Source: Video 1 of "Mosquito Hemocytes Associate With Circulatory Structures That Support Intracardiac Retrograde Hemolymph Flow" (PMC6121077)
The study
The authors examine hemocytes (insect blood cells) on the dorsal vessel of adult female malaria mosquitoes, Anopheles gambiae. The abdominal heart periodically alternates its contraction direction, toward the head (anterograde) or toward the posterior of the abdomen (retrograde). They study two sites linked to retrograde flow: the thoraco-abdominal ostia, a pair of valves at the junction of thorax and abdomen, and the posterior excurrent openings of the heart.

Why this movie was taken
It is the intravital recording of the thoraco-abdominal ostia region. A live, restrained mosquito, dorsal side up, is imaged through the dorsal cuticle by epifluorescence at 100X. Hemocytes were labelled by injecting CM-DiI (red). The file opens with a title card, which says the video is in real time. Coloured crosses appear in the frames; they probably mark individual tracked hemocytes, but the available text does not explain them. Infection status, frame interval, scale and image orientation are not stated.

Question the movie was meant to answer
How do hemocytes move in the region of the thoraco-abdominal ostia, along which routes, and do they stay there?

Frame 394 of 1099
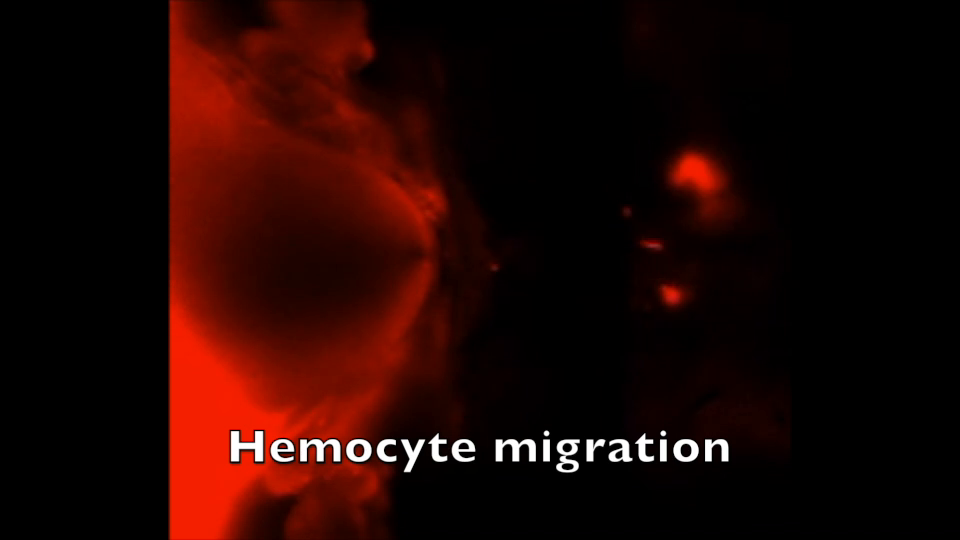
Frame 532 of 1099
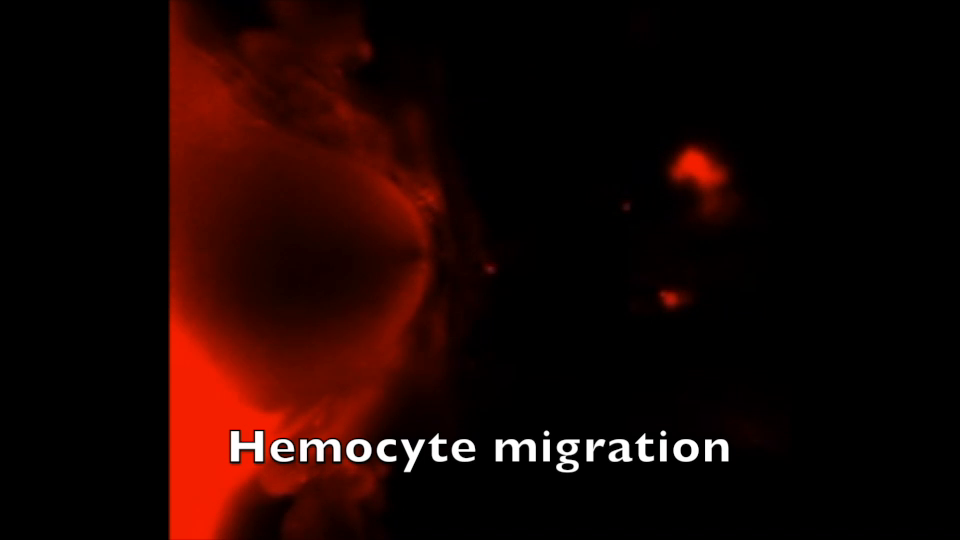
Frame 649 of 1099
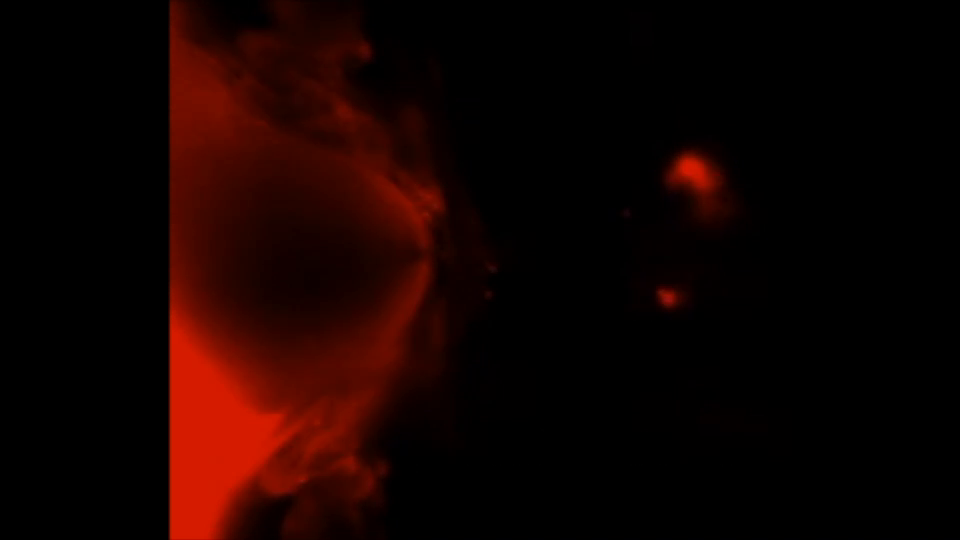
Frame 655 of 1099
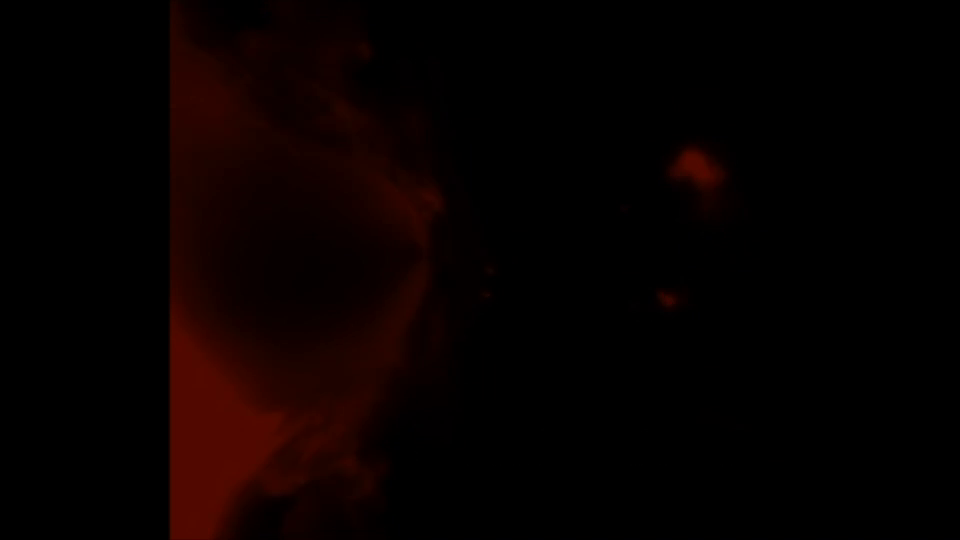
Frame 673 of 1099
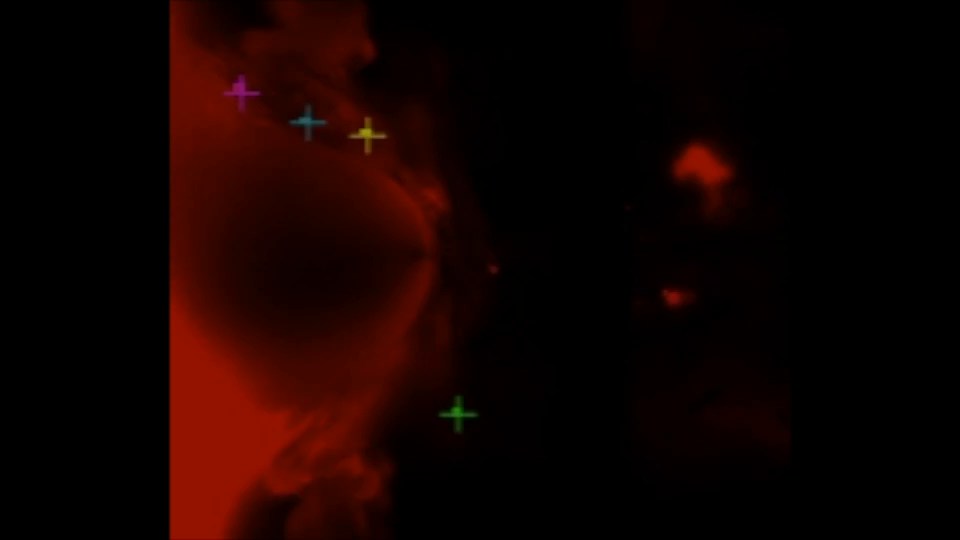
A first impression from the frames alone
Net transport stalls during a missed beat, then becomes more effective as the rhythm recovers and quickens. Seen: a steady interval of about 16 frames is interrupted by one of about 30 (495-525), followed by about 22, 20 and 14. The cell gains roughly a third of its distance over seven beats before the gap, hovers during it, then covers most of the remainder within a few beats. Inference: the pump may have changed mode, perhaps with a heartbeat reversal or a larger stroke after the pause. However, the first channel delivered cells quickly before the gap, so a simple switch from anterograde to retrograde does not fit easily. Flow speeding up where the channel narrows toward the valve is a plain alternative.

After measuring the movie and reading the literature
Missed heartbeat stalls a blood cell near valve
In one mosquito, one blood cell stopped advancing toward a heart valve while about one beat was missed; its later, larger steps may only reflect being closer to the valve, and this movie cannot tell that from a changed pump.

Blood cells approach the mosquito heart's front valves in pulses. The first reader saw one cell stall during a missed beat and then advance in larger steps, and wondered whether the pump had changed mode. The evidence is one mosquito, one cell and one gap. The test that would decide, equal start distances before and after the gap, cannot be run: no starts overlap.

The stall is seen. Abdominal landmarks twitch every 14-18 frames until about frame 494, then at 525, 547 and 567, and then every 12-14 frames. The cell steps inward with each twitch and recoils between twitches; in the long interval it drifts back about 10 px. With no beat there is no inward step. The second half of the file is an exact replay.

The cause of the larger later steps is untested. Raw steps rise from about 22 to 36 px, but the cell is nearer the intake. Flow into a fixed sink should reduce squared distance by a constant amount, and over nine beats it roughly does (4786 px squared per beat before, 4462 after). Net gain after recoil is also similar. In 2 of 2 authors' tracks in the other channel, large steps occurred while the rhythm was steady.

Several measurements count against this reading. Before the gap, steps shrank slightly as the cell approached. The last four of 13 beats fall far below the constant. The other channel gives three to seven times larger squared steps. The rise is abrupt at the second beat after the gap. A plain step change at that beat fits nine beats as well as the sink, fits ten beats better, and fits all 13 worse. Position is therefore about an even bet, and a larger intake per beat remains open. The first beat after the gap was ordinary, and step size did not follow the preceding interval, so a simple rebound after the pause is not supported.

Why the beat was missed is also unknown. The field dims from about 465 to 493 and the abdomen jerks at 489, just before the gap. Body movement, focus change or a reversal could be involved; in this species abdominal contractions end at a reversal. Contraction direction could not be measured: lags show no flip, but the test is coarse and lacks a positive control.

The source paper reports entry routes and speed, not this pause; its Figures 1, 2 and 5 are diagrams and still images. Pulsed flow and reversals are established (PMC2944847). What is left is a single beat-by-beat track, of low interest.

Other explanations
1) A larger intake per beat starting at the second beat after the gap (about 0.35). For: best fit over 10 beats; the rise is abrupt; late tissue pulses are somewhat larger than those just before the gap (about 5 vs 4 px). Against: the first post-gap step is 23 px; at 547-567 tissue amplitude was only 4.3 and 1.5 px while steps were already 36-39 px; late amplitude does not exceed the early beats.
2) Heartbeat reversal at the gap (about 0.35 that one occurred; about 0.2 that it explains the larger steps). For: pause and new interval on a plausible time scale; in this species ventral abdominal contractions end within 0.25 s of a reversal (PMC2944847), and a body movement precedes this gap. Against: the cell is drawn toward the ostium before and after; lag between abdominal landmarks shows no sign change (+0.19 vs +0.12 frame); rates are nearly equal in both directions in published data. The lag test is weak: short baseline, 2-frame sampling and no known reversal as positive control. Direction is undetermined.
3) Body movement or refocus contributing to the gap or to the apparent change (about 0.35 for the gap; about 0.05 for the steps). For: dimming and jerk. Against: landmarks settle within about 3 px while steps change by more than 20; a shift at 325-340 had no gap.
4) Splice or repeated frames in the first pass (about 0.03). No frozen frames found; tissue and cell run continuously across 489.
5) Narrowing channel, as the first reader suggested: a form of the position reading, not separable from the sink model here.

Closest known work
Nearest opened: PMC2944847. Same: Anopheles gambiae, pulsed extracardiac flow with oscillation and net drift, frequent reversals (about 19/min), abdominal contractions ending at reversal. Differs: flow measured in lateral and ventral abdomen, not at the thoraco-abdominal ostia; no missed beat; no step against distance. Left as new: one cell's beat-by-beat steps toward these ostia across one long interval.
PMC13542457 (opened): heart about 2.0 Hz, nearly equal in both directions, about 9 reversals/min; no cell transport.
PMC6121077 (source, opened): entry routes only.
PMC2672055 (not opened; title and abstract opening): microbubble flow inside a grasshopper heart; different animal and site.
Searches showed no title or abstract on step size across a pause at these ostia.

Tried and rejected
My first-draft claim that geometry alone accounts for the larger steps: narrowed after the model comparison tied or reversed with the number of beats included. Wave direction by block intensity PCA: lags inconsistent between neighbouring blocks. Valve-side versus abdominal lag: valve-cell signal contaminated by intensity changes and by the arriving cell. Direction from cells in the heart: a streak at 393 and dots near x=530 at 401-403 could be one cell moving headward, but the link is not visible. Video 2 beat timing: updates too sparse. Replay as a second sample: exact copy. Step size against preceding interval: correlation -0.16 over 9 beats, so a longer filling time does not predict a larger step.

